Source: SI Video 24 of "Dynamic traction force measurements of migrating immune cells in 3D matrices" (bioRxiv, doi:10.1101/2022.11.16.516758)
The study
The authors develop a method (Saenopy) that measures how cells deform a 3D fibre gel and calculates the forces from it, without having to kill or relax the cell. They apply it to cells including NK92, a human natural killer cell line, embedded in collagen gels.

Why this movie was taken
It is an example of the measured deformation field around one NK92 cell in a 1.2 mg/ml collagen gel; no drug treatment is mentioned. The box is the imaged volume (123×123×123 µm). Arrows in it show local displacement of the collagen, measured from confocal reflection images; colour gives size, from 0 (dark blue) to 1.5 µm (dark red). Per the methods, displacements are relative to a reference state estimated from the median over the recording. The grey floor of the box is the intensity-projected bright-field image of the unstained cell. One stack per minute; the printed clock runs from 1 to 23 min. There is no separate scale bar.

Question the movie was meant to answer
How do the deformations of the collagen around the cell vary over time, if at all, and how do they relate to the cell's shape and position?

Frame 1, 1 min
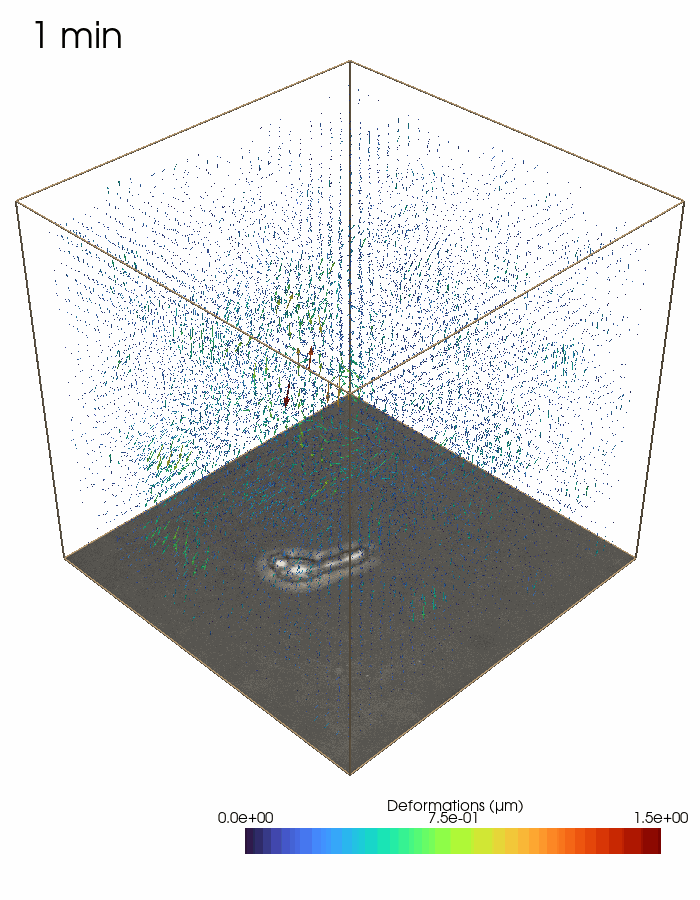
An NK92 cell, a human natural killer line, sits in a soft, porous network of collagen fibres. Lymphocytes like this usually migrate in an amoeboid way: actin polymerisation extends the front, actomyosin contraction squeezes the body and rear, and the cell slips through pores with weak adhesion. In other work, they can also grip and pull the matrix, for instance when a nucleus must pass a narrow pore. Because collagen is elastic, such forces should displace fibres nearby. The experiment asks whether this loading is steady or comes in bursts, and whether it follows shape and movement. Since the reference is a median over time, a constant pull would largely disappear; the arrows report departures from the typical state.

At 1 min the cell is already polarised, with a broad body and a narrow extension, but one frame cannot say which end leads. Most of the collagen is barely displaced. A few vectors of over 1 µm point in opposing vertical directions above the cell's floor projection. Reflection slices of this recording place the cell about 50 µm above the floor, so these vectors probably lie 10–25 µm above the body rather than beside it. Optical distortion of the fibre image by the cell could produce them, as could local pushing or pulling. Patches of moderate displacement farther away may be background, so no organised contraction toward the cell is evident yet.

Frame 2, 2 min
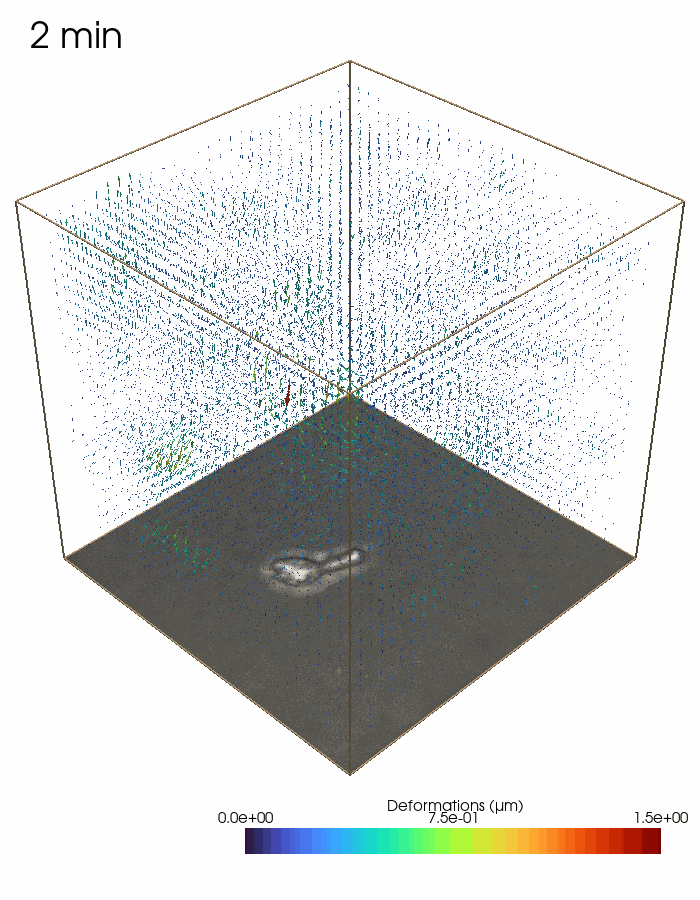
The NK cell is changing shape without yet loading the gel more strongly. Its body has become broader and more compact, and the extension now joins it at a clearer neck. The cell looks slightly shorter overall, as if both ends had drawn in a little. Cortical actomyosin contraction could do this by moving cytoplasm into the body, and a tight collagen pore could also set the neck, but neither is visible here. The direction of travel remains open.

The collagen shows no new pull toward the cell. The strong upward vector of the first minute is gone and its neighbours have weakened, while one large downward vector persists. Persistence argues against purely frame-to-frame noise, but a real force should also drag neighbouring fibres strongly. The coherent patch off to the side of the body also persists, probably reflecting a slow difference from the median state. Weak vertical displacements newly seen far from the cell look more like drift or tracking error than traction.

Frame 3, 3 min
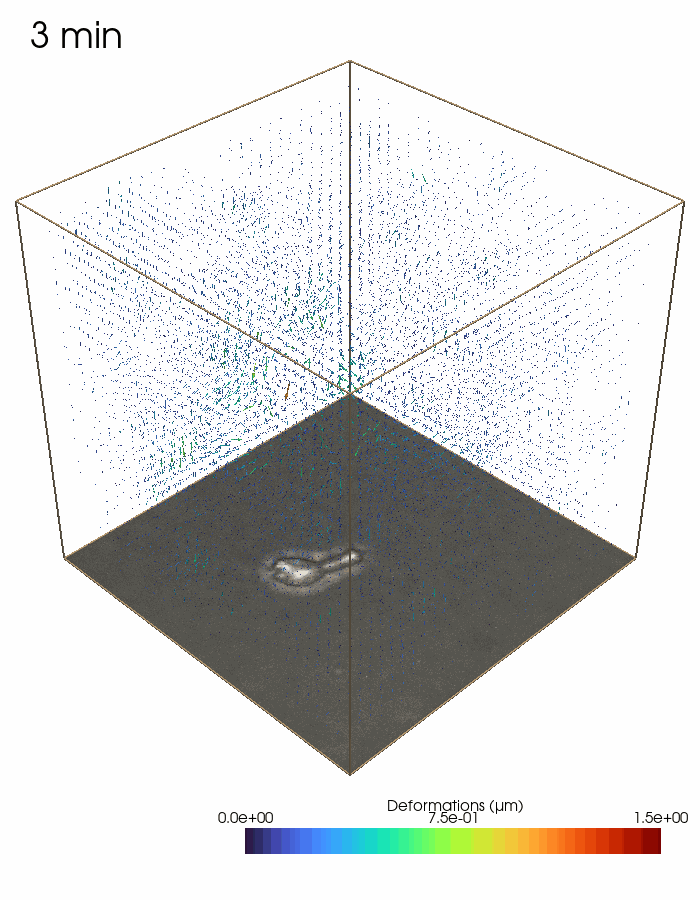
The NK cell holds its shape and place, and the collagen around it sits closer to its median state than a minute ago. The body, neck and extension are nearly unchanged; only the body's free end looks slightly more lobed, possibly small cortical protrusions, though that is near the limit of what bright field resolves here. So the compaction of the previous minute has not led into a step forward or a visible pull.

The weak vertical displacements far from the cell have largely gone, all together, which fits stage or gel drift better than a force spreading from one cell. The coherent patch to the side of the body has also shrunk and changed direction, so my reading of it as a slow difference from the median now looks doubtful. The large downward vector persists but is weaker. Modest displacements around it point in mixed directions rather than converging, so a contractile burst is still not evident; a steady pull would remain hidden.

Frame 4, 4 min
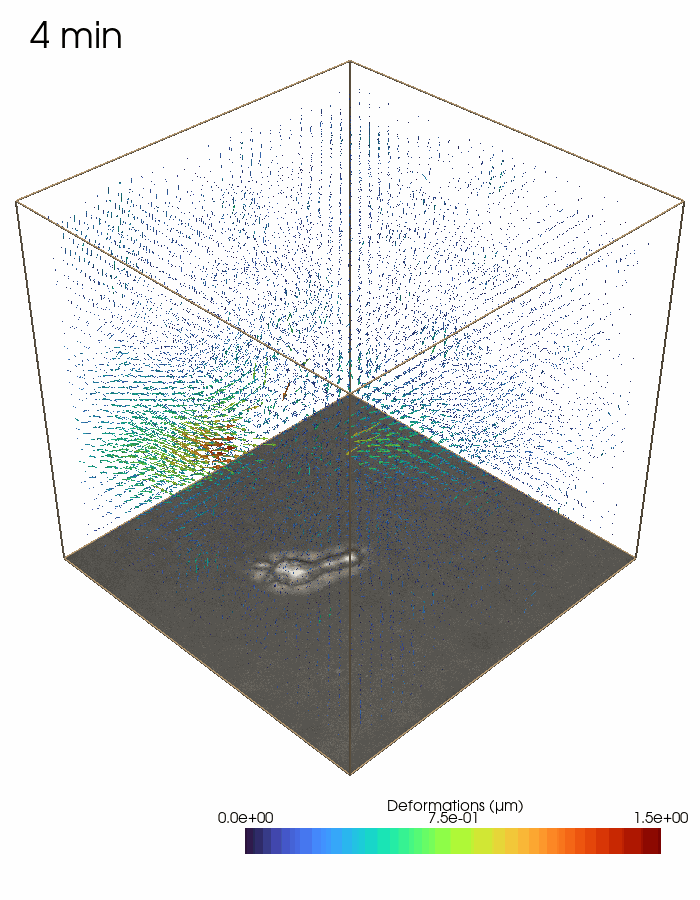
The NK cell has begun a contractile burst, pulling collagen in from both ends of its long axis within one minute. Beyond the body's free end, fibres move toward the cell by up to about 1.3 µm. A weaker field beyond the extension points back the opposite way. Displacement fades smoothly with distance over tens of micrometres, as expected when a local pull spreads through linked fibres; drift would move the whole gel one way.

At the same time the body's free end pushes out a small lobe, set off by a constriction, while the extension's tip stays put. The slight lobing at 3 min was thus probably the start of this protrusion. My guess is that the lobe has gripped fibres in front and actomyosin is pulling against it, perhaps to draw the nucleus through a pore. That would make the body end the front and the extension a trailing uropod, but the cell has not clearly advanced. The isolated downward vector barely changes, so it is probably tracking error.

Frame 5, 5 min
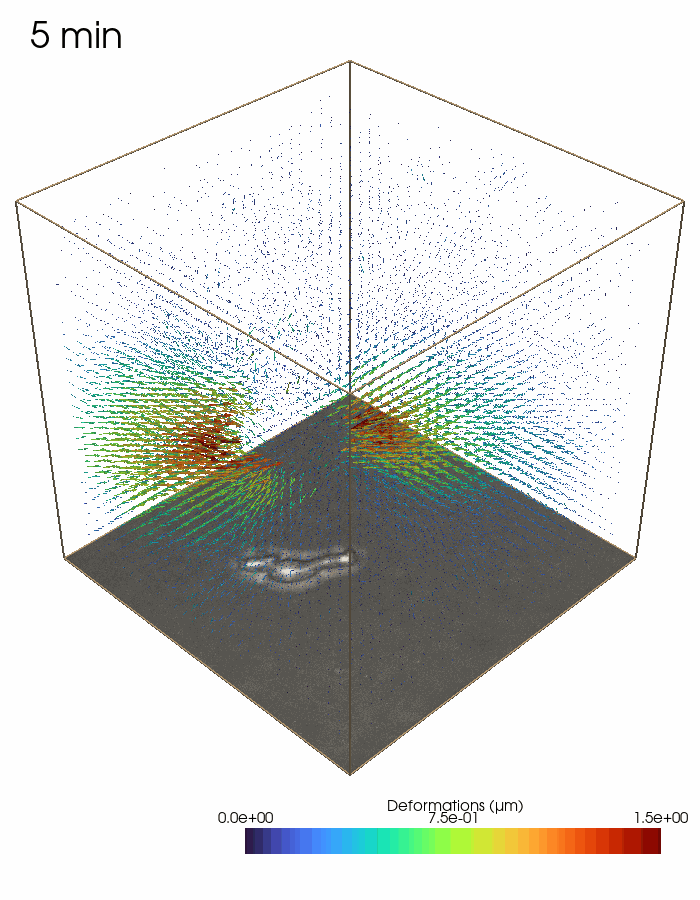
The NK cell's contractile burst is strengthening and now pulls hard at both ends. Beyond the lobe, displacement reaches about 1.5 µm, the top of the scale, so the true peak could be higher. Beyond the extension it has roughly doubled to nearly as much, while the collagen between barely moves. Reflection slices from this minute show the cell about 50 µm above the floor, lying in that quiet gap with each tip close to one of the strong fields. These opposed fields form a force dipole: tension through the cell draws both anchorages inward, and the forces must nearly balance. The earlier imbalance therefore need not mean a stronger front; local gel stiffness or residual drift could have skewed it.

Meanwhile the lobe has lengthened by a few micrometres as fibres ahead of it move the opposite way, toward the cell. That supports a lobe that grips and pulls; simple pushing would drive fibres outward. Probably actin polymerisation extends its tip while myosin contracts behind. The body, possibly holding the nucleus, has hardly advanced past the constriction, and the extension's tip may have drawn in slightly, favouring the lobe as front. The isolated downward vector has faded to roughly half a micrometre. It lies about 10–15 µm above the body, outside the dipole, so optical distortion by the cell below is a likelier source than traction.

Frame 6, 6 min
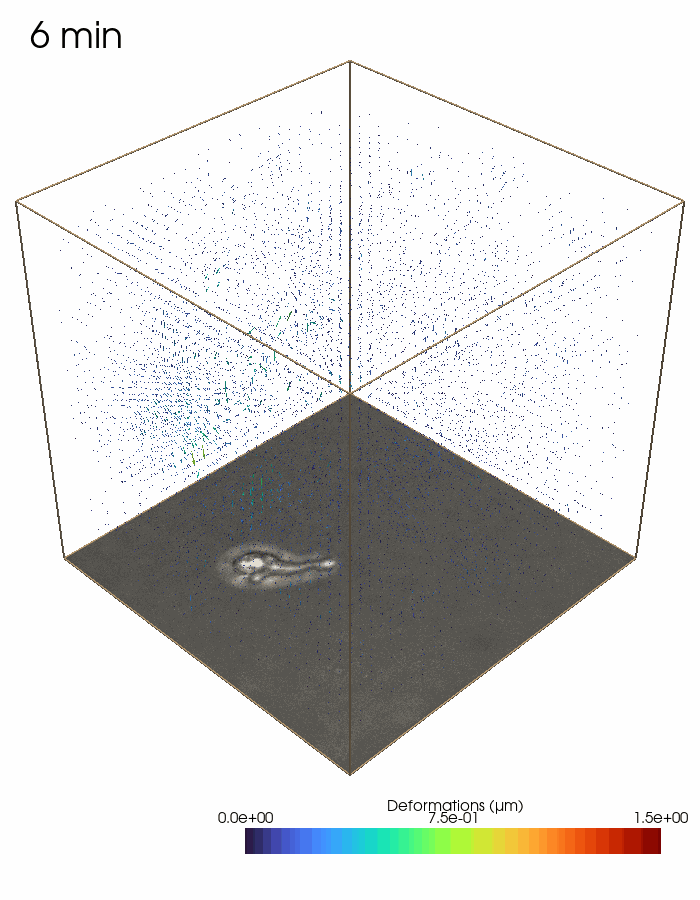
The NK cell has moved the bulk of its body past the constriction, and the collagen has sprung back, all within this minute. The bulky body, which may carry the nucleus, has shifted by roughly 10–12 µm into the space the lobe held, while the leading edge has advanced only about 2 µm. The extension's tip has drawn in by about 5 µm and now trails as a tapering tail. This makes the lobe the front and the extension the uropod for this step. It fits my guess that the burst helped drag the body through a tight spot, although cytoplasm squeezed forward into the lobe would look similar without a marked nucleus.

Both opposed fields have collapsed together, with only weak displacement left near the front, so the fibres recoiled largely elastically. Simultaneous loss fits a dipole: if myosin relaxes or either grip slips, tension falls at both ends. One-minute sampling cannot separate these, nor show whether release preceded the body's passage. Scattered vertical vectors near the body may reflect fibres pushed aside, or tracking error.

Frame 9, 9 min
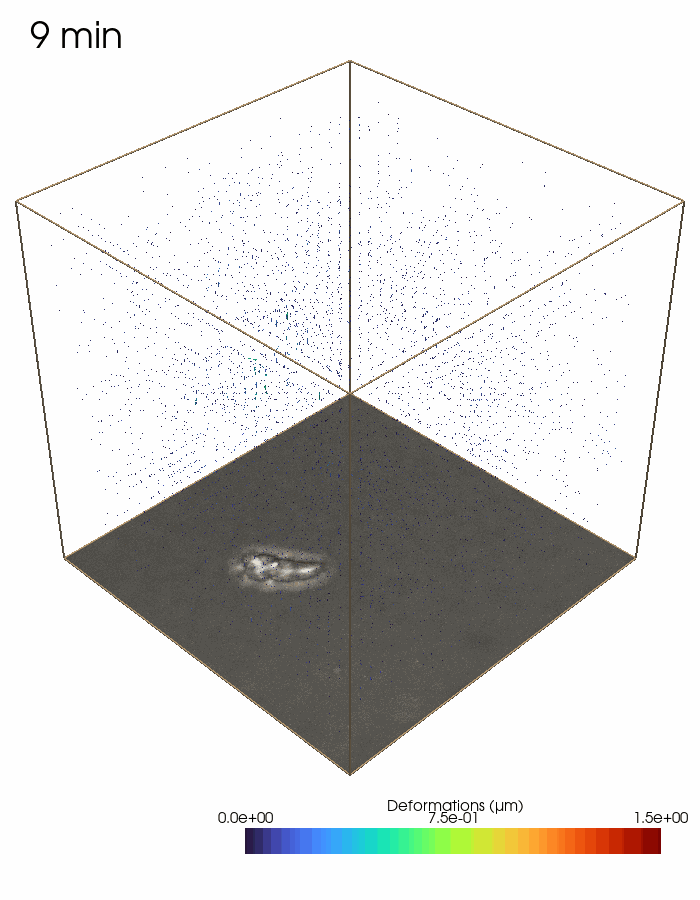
After its contractile step, the NK cell drifts a little further forward, then stalls and rearranges without loading the gel anew. By 7 min the front had gained about 4 µm and the tail had drawn in by rather more. That gain was lost by 9 min, as the body slipped back and the rear lengthened again and swelled from a thin tail into a broad, blunt lobe. Contraction at the front probably pushes cytoplasm into the rear while front adhesion is weak. Polarity may be loosening, so the front I called confirmed at 6 min holds for that step only.

The weak residual field around the front faded over these three minutes, leaving the collagen near its median state. This means release had a fast phase and a slow tail, either from viscoelastic fibre recovery or from a fading grip. Such large shape change with little deformation suggests low-traction, amoeboid remodelling, though any steady pull would stay hidden.

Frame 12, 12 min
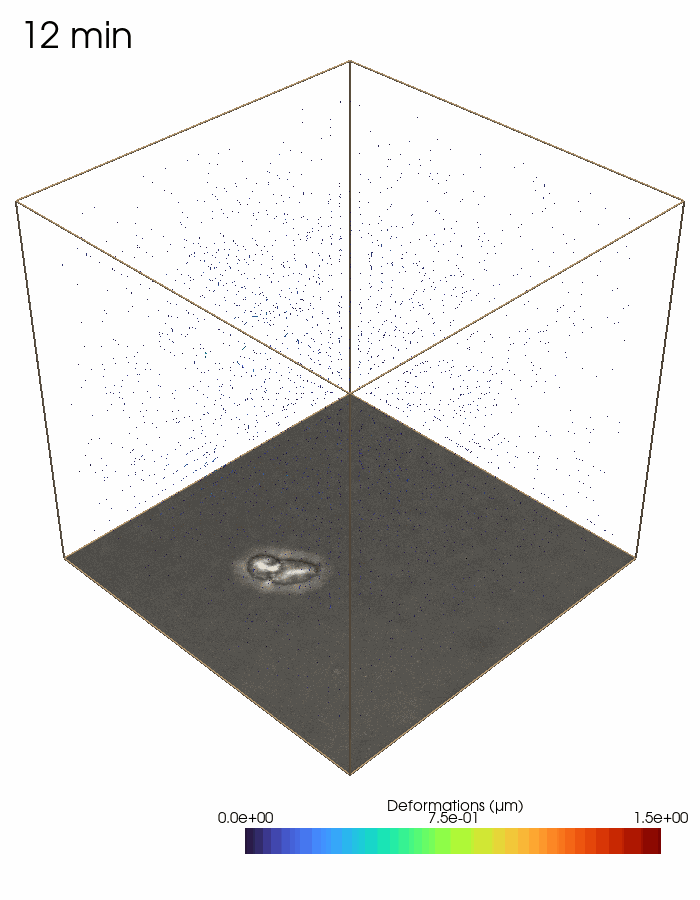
The NK cell is resting between steps, drawing in both ends and redistributing its contents without pulling noticeably on the gel. Its irregular lobes smooth away and it shortens by about 2–3 µm, mostly by 11 min. It gathers into a compact, rounded lobe with a narrower lobe attached. By 12 min the rounded lobe is smaller and the other broader, with a sharp neck between. Cytoplasm has probably flowed through the neck under cortical actomyosin pressure, while the nucleus may stay in the rounded part. The neck lies within about 2 µm of the constriction that the body passed after 5 min. The cell is thus straddling the same place in the gel, which suggests a fixed collagen pore more than a ring made by the cell, although the fibres are not visible here.

The gel grows quieter still. A few vertical displacements of roughly half a micrometre, still present at 10 min, are gone by 11 min, and the weak ones left point in mixed directions. Contraction that reshapes the cell therefore need not load the collagen: the 4–5 min burst probably needed firm grip at both ends.

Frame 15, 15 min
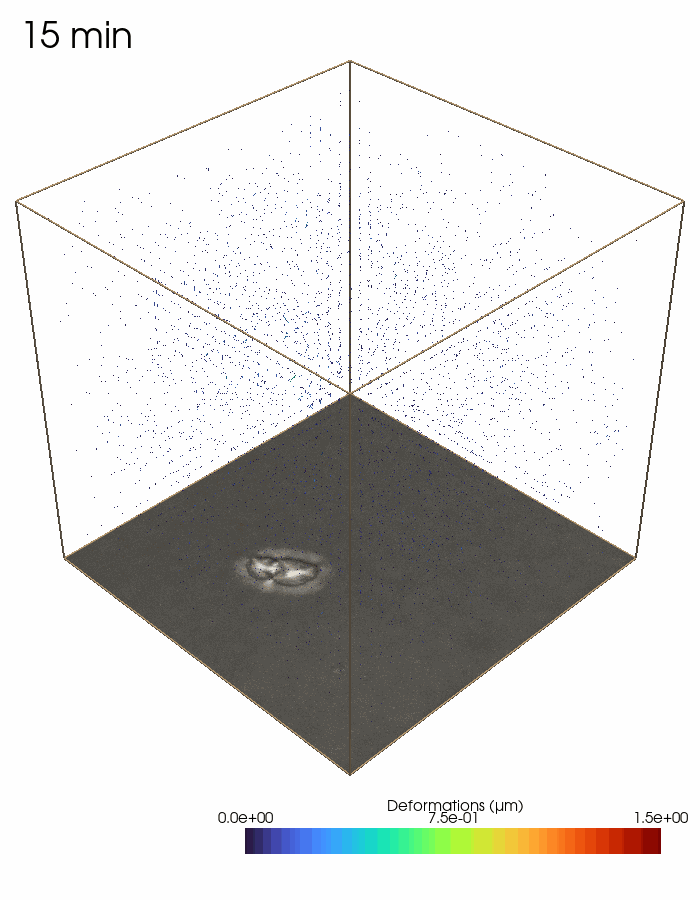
The NK cell stays in place and shifts its contents back and forth through the neck, while the collagen remains almost unloaded. By 14 min the rounded lobe has swollen slightly as the other lobe narrows; by 15 min this has reversed, leaving the rounded lobe smaller and more irregular and the other fuller. Such reciprocal change suggests cytoplasm squeezed from one lobe to the other, probably as cortical actomyosin tension alternates between them. The neck stays within about 1–2 µm of one place in the gel while the lobes on either side change. That adds support for a collagen pore holding the cell, though a stable contractile ring would look similar. With the rounded lobe this changeable, my guess that it holds the nucleus is weaker.

Only a few displacements of about 0.3–0.5 µm appear by 15 min, mostly in line with the space above the cell, amid a very slight rise through much of the volume. They lack the opposed inward fields of the 4–5 min burst, so they are more likely optical distortion by the changing cell and drift than pulling. Internal flow alone evidently needs little traction.

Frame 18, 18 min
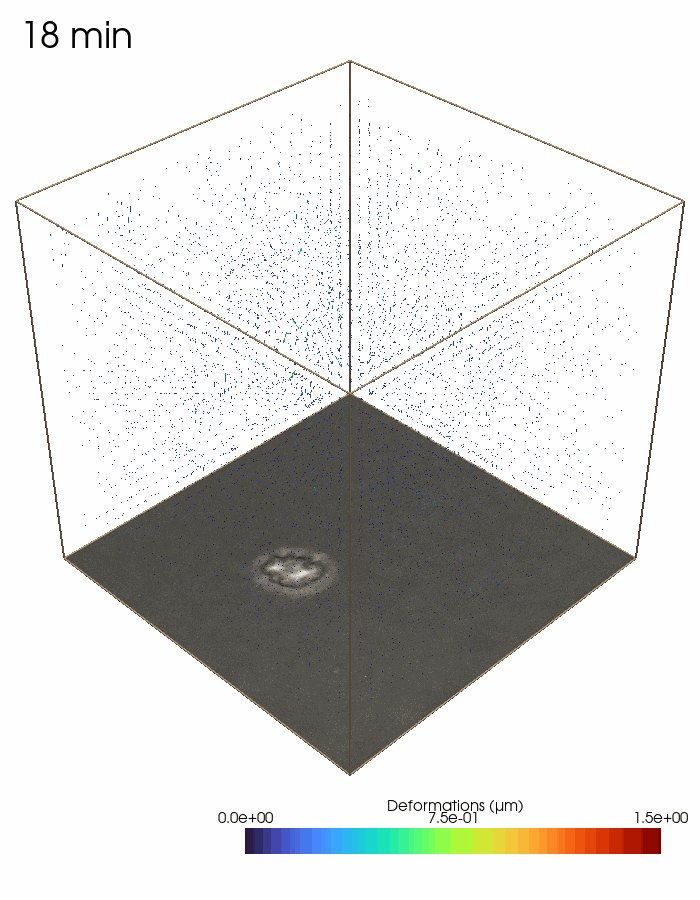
The NK cell has drawn its front lobe back and gathered into one compact body on the rear side of the constriction, losing the neck between 15 and 16 min. By 18 min, the end that carried the rounded lobe has come in by roughly 5 µm and the opposite end has moved out by about half as much. The body's centre now lies within a few micrometres of where it was before the 4–6 min step, so that advance has been undone; what remains is the withdrawn tail. Cortical contraction at the withdrawing end probably pushed cytoplasm backward. The remaining front tapers to end only about 3–4 µm beyond the neck's former site. A cell backing out of a fixed collagen pore would look like this, and so would a cortical ring that relaxed.

This return involves no paired inward pull like that of the 4–5 min burst, so passing back did not visibly load the gel. A small group of displacements, probably above the cell, grows stepwise to about 0.6–0.7 µm in mixed directions. Optical distortion by the reshaped cell is a likely cause, with fibre shifts or weak local traction also possible. The faint rise through much of the volume looks more like slow drift from the median than a cell force.

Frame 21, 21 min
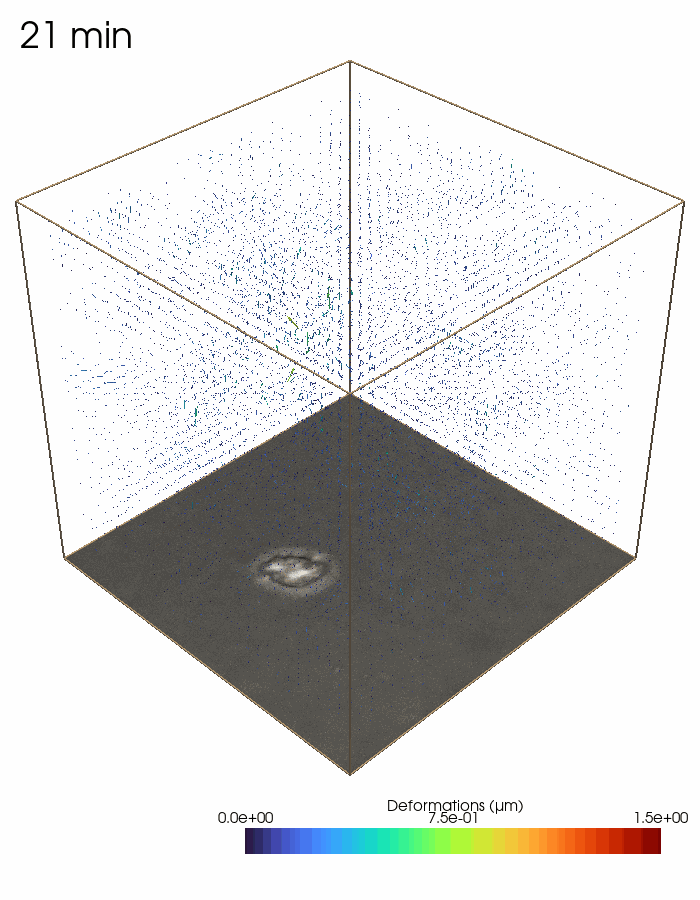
The NK cell stays compact and in place, reshaping its edge without a new contractile burst. A small projection extends by about 2–3 µm by 20 min, from the end that led the earlier step and faces the former neck, and has drawn back by 21 min, leaving a smoother outline. It was probably a brief protrusion, either actin-driven or a bleb, that failed to grip collagen or to enter the gap ahead; neither the body nor the opposite end follows it.

The few stronger displacements in line with the space above the cell remain at nearly the same sites and reach about 0.7–0.8 µm. Such persistence makes random noise unlikely, but a cell that keeps its shape would also distort the image of the fibres above it in a lasting way. Resettled fibres or a weak sustained pull remain possible. Farther off, weak displacements rise across much of the volume, with patches of about 0.3–0.6 µm, but no opposed inward fields appear. This still suggests drift from the median more than traction, though some weak pull may be mixed in.

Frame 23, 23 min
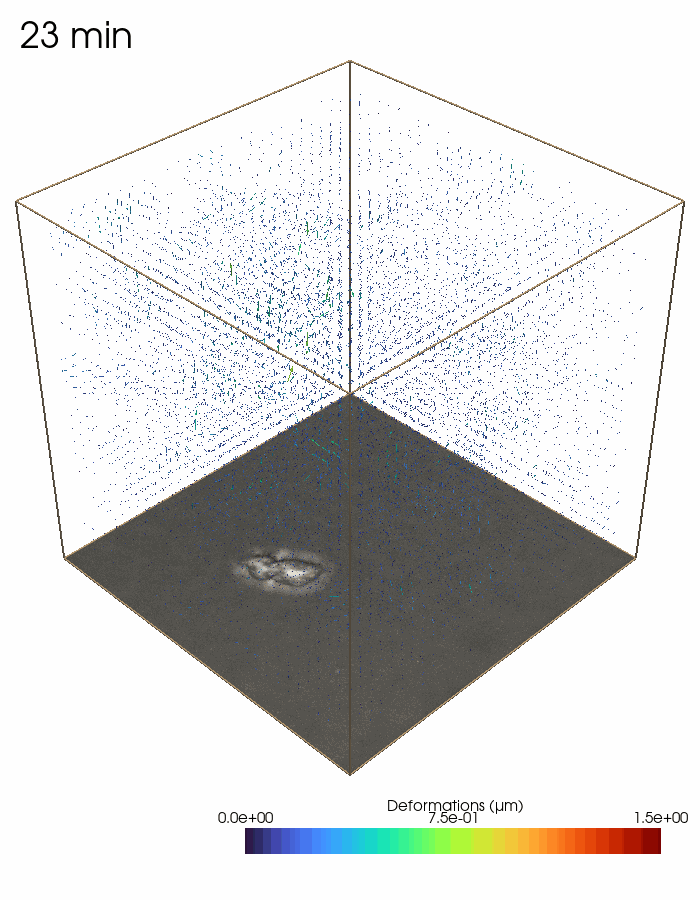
The NK cell is polarising again: it pushes a small lobe out of the same end that led the 4–6 min step, while the other end draws in slightly. It lengthens a little by 22 min; by 23 min the new end has advanced about 5 µm and a neck separates lobe from body. The neck reappears within about 2 µm of where the cell was constricted at 4–5 and 12–15 min. A contractile ring would have to form again at the same place in the gel, so a fixed collagen pore that the cell is probing a second time is the simpler explanation. Actin-driven protrusion or pressure-driven flow could extend the lobe.

A similar lobe preceded the 4–5 min burst, but no paired inward pull has appeared by the end of the recording. One of the stronger displacements, probably above the cell, is gone by 22 min; others persist at about 0.7 µm. Weak displacements still rise across much of the volume, including a distant aligned patch at about 0.4–0.6 µm by 23 min, which fits drift better than traction, though weak pulling may contribute.

Over 23 min, this cell loaded collagen clearly in one short burst, tied to a forward step that it later reversed; most shape changes, including the return, produced no comparable deformation. A constant pull would remain hidden.

